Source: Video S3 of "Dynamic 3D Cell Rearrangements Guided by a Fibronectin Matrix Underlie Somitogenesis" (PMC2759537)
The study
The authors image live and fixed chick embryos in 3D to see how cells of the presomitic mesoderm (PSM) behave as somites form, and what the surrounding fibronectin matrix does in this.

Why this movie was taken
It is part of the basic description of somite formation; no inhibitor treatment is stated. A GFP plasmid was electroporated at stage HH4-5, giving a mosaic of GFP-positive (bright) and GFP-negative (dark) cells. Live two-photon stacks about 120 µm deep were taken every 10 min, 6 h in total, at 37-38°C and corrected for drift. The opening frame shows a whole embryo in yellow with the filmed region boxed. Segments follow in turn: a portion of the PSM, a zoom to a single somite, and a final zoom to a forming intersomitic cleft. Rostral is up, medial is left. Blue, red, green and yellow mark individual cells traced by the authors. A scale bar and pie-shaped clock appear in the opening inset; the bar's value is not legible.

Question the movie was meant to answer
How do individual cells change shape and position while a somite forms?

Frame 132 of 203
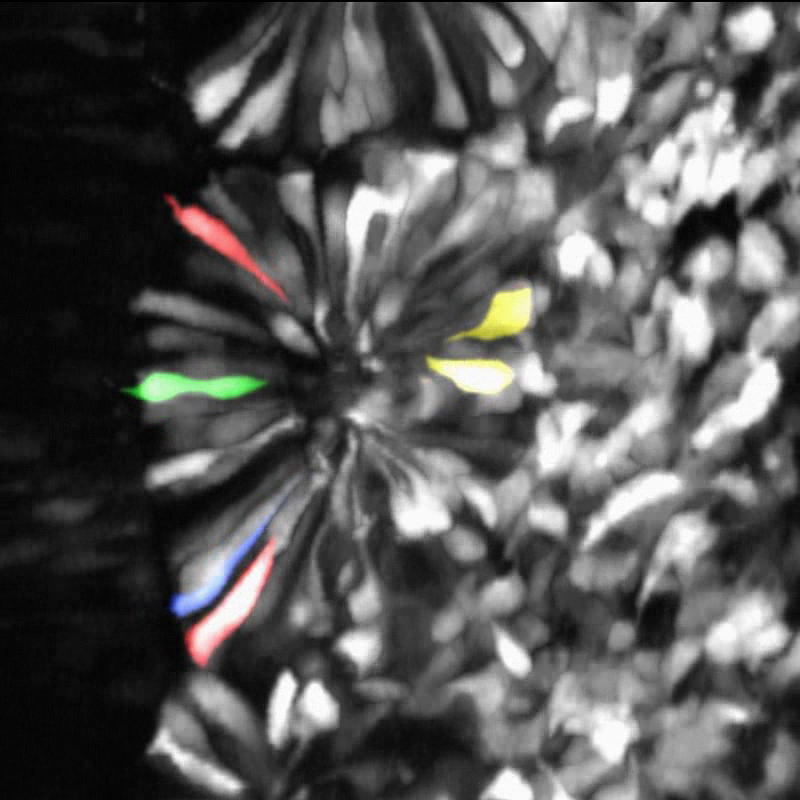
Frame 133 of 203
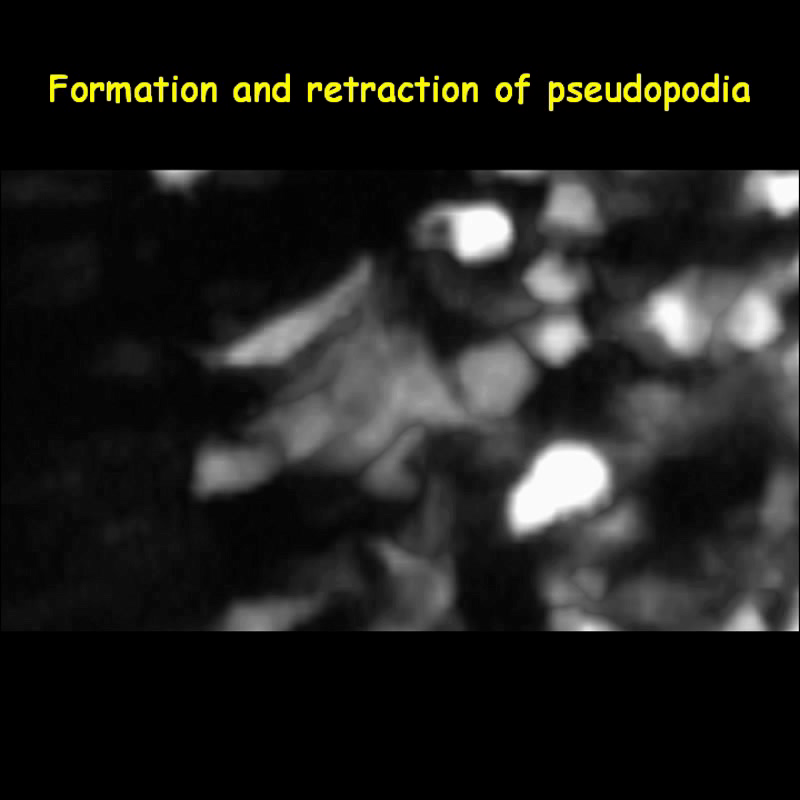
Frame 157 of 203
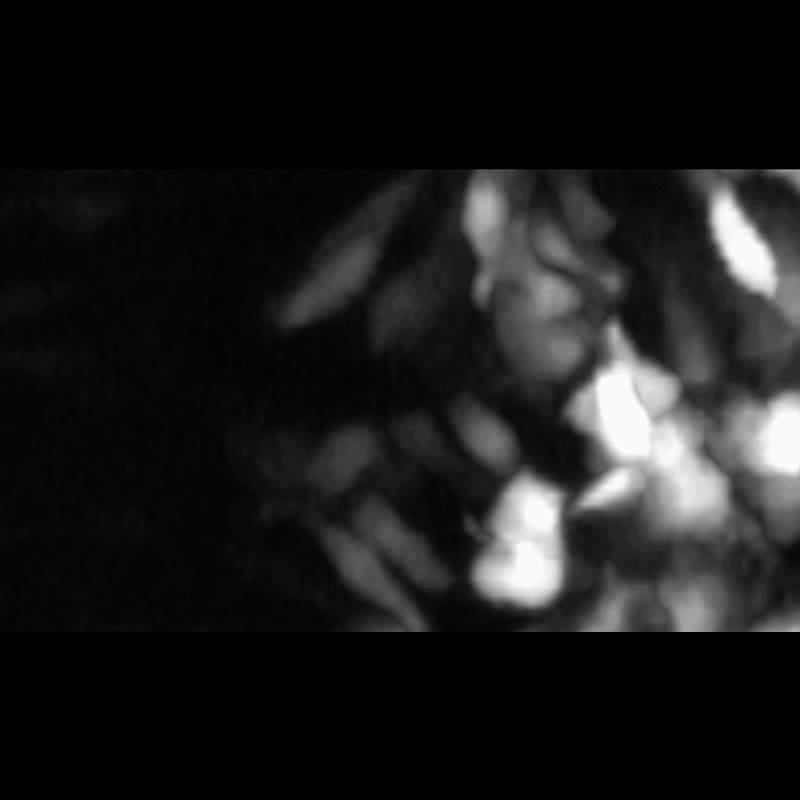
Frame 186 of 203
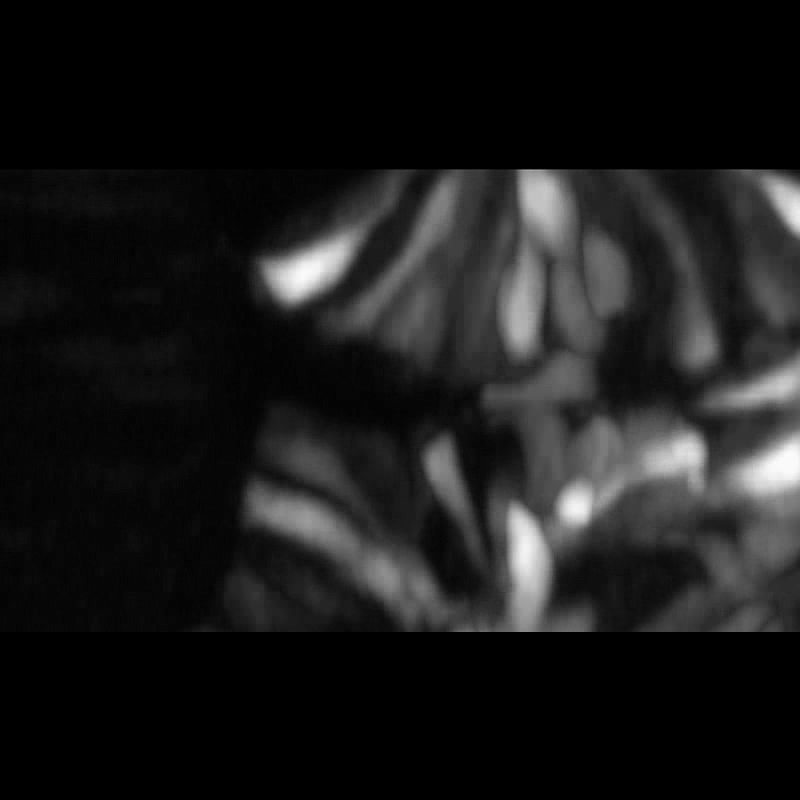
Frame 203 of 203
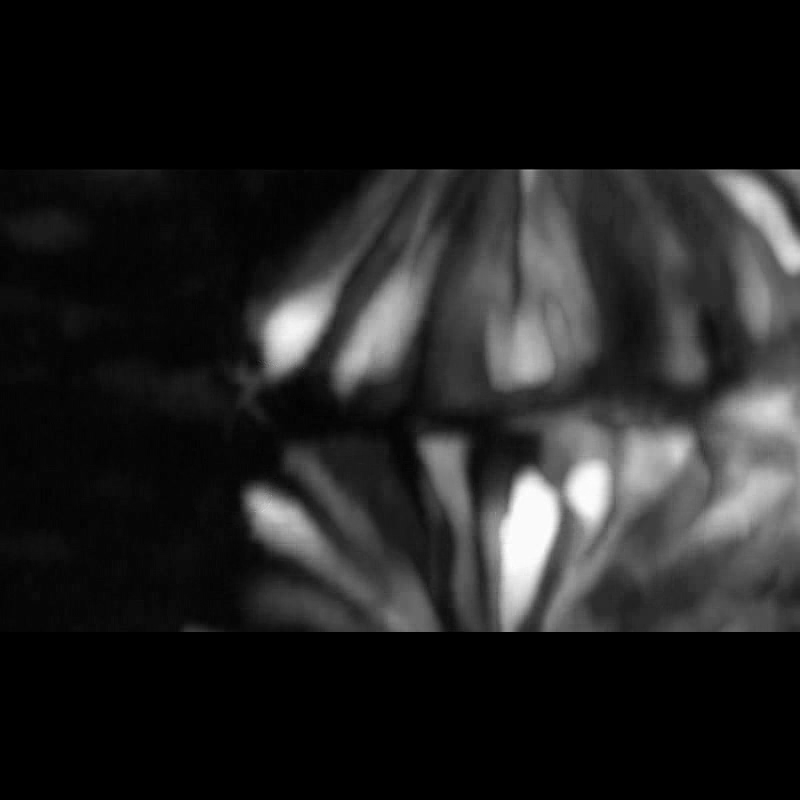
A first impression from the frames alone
The cleft narrows almost entirely from the rostral side. Seen (by-eye estimates in the earlier notes): the gap falls from roughly 11-16 to 5-6 µm as rostral bases advance about 6-8 µm, while the caudal front moves under 2 µm. A new boundary would be expected to widen or hold. Inference: the rostral somite's caudal wall expands or settles onto cleft matrix, while the caudal somite's front is already anchored. Single cleft and plane; drift correction or a focal shift could contribute.

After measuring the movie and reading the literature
One-sided cleft narrowing mostly reflects pinned image frame
A gap between two forming chick body segments seems to close only from the head side, but the authors' drift correction appears to hold the tail-side segment still, and measured against the neural tube the tail-side wall approaches at least as much.

What limits this report comes first: it rests on one cleft in one embryo, the raw stacks were unavailable for re-registration or a second depth, and no fibronectin was imaged. The one-sided closing did not repeat: of three clefts examined, the left one shows none and the older right one is too erratic to judge.

As displayed, the observation is correct. Over 270-360 min the labelled edge of the rostral somite moves about 7.6 µm caudally, the caudal edge about 1 µm, and the medial gap falls from about 11.6 to 5.4 µm. Widths depend on threshold, because unlabelled cells line the cleft, and on a scale uncertain by about 30%.

The inference does not hold. 'One wall moves, the other is anchored' needs a reference frame. The Methods say each stack was moved so that the centre of the 'first formed somite' stayed stationary. Which somite is not stated, but the core of the caudal one is the steadiest of 11 windows across the movie and moves 0.2 µm here, while the rostral somite (+3.3 µm) and neural tube (about +3 µm) travel together. Against the neural tube, the caudal front approaches in 7 of 8 overlapping strips (median 1.7 µm), the rostral wall in only 4 of 8 (median 0.85 µm). Whole-width windows give about 1.2 and 2 µm. The split is uncertain but not one-sided.

The narrowing partly reverses an earlier opening. Tissue spreads along the axis at 100-180 min and converges after about 260 min, in medial, lateral and contralateral mesoderm. Axial shortening and tilt would look alike.

Some measurements go against this reading. The caudal core is imperfectly pinned (-2.3 µm at 240-270 min). The rostral wall outruns its own core by 1.3-1.6 µm, and the labelled edge gains about 3 µm more, unexplained. The left cleft does not narrow despite the general convergence. The rostral somite lengthens axially while converging mediolaterally by about 5 µm, which argues against a simple focus shift towards its equator and for a small local shape change. Mediolateral narrowing of forming somites is already described by the authors.

The source paper's Figs 1, 2, 3, 6 and S1 were opened; none plots gap kinetics. Related papers concern fibronectin, strain or epithelialization order.

Conclusion: the motion on screen is real; its asymmetry is mostly a consequence of the reference frame. What remains is a micrometre-scale wall advance in one cleft, cause untested.

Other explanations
1. Active expansion or settling of the rostral somite's caudal wall, caudal front anchored (first reader). For: the wall outruns its core by 1.3-1.6 µm; the rostral somite lengthens axially (rostral wall +2.5, caudal +4.6) while its windows converge mediolaterally by about 5 µm (+1.2 medial, -3.7 lateral), a local shape change. Against: the front is not anchored in the tube frame (7 of 8 strips approach), the wall exceeds the tube in 4 of 8, the left cleft does not repeat it, and no matrix is imaged. About 15% as main cause; a small local contribution is likely. Mechanism untested.

2. Focus shift toward the somite equator, or axis tilt. For: new bright cells and rising brightness; rendered slabs; field-wide reversal fits tilt. Against: an equatorial shift should enlarge the somite in both axes, but its mediolateral windows converge; tracking correlations are 0.82-0.95. About 25% as a material contributor; tilt is not excluded.

3. GFP mosaicism or threshold: 'cleft width' is only the distance between labelled cells. For: 86-140 px at one time depending on threshold. Affects width; may explain the unmatched 3 µm of edge advance.

4. Splice or zoom change: rejected, 186 and 203 match the second zoom at the same scale 0.62 and nearly the same offset (r 0.99).

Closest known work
Nearest: PMC2759537 (source, opened): same movie and cleft; gives the reference frame, the earlier epithelialization of the caudal wall, and mediolateral narrowing of the forming somite; does not measure the gap. What is left as new is only a small, single-cleft wall advance.

PMC9266262 (opened by keyword): chick cleft formation needs fibronectin and actomyosin; it cites anteroposterior length adjustment of recently formed zebrafish somites. No front kinetics in passages read.

PMC7109633 (opened by keyword): imposed axial strain deforms chick somites and can yield new boundaries; strain is external and cleft closing was not measured in passages read.

PMC9919497 (opened by keyword): order of epithelialization in fixed chick PSM; no live gap dynamics in passages read.

PMC6107556 (opened by keyword): 4D imaging of differentiating chick somites; no matching cleft passage found.

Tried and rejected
Neural-tube registration inside the final zoom: +17 to +24 px, direct correlation only about 0.2, so wide-view tracking was used. Thresholds 28 and 36: dark cells make the caudal edge jump. Older right cleft width: erratic. Left cleft: patch windows, no one-sided closing; the cleft was located by eye and windows are noisy. Youngest right cleft: viewed only. Dense flow gave the same broad trend as patch tracking. Mediolateral tracking as a focus test: convergence, not expansion. Time-split tracking: most relative motion falls in 270-300 min (rostral wall +2.7, then +1.2 and +0.3), and the caudal core shifts -2.3 µm in 240-270 min, so the pin is imperfect. S4 viewed, not measured. Splice or zoom change rejected.

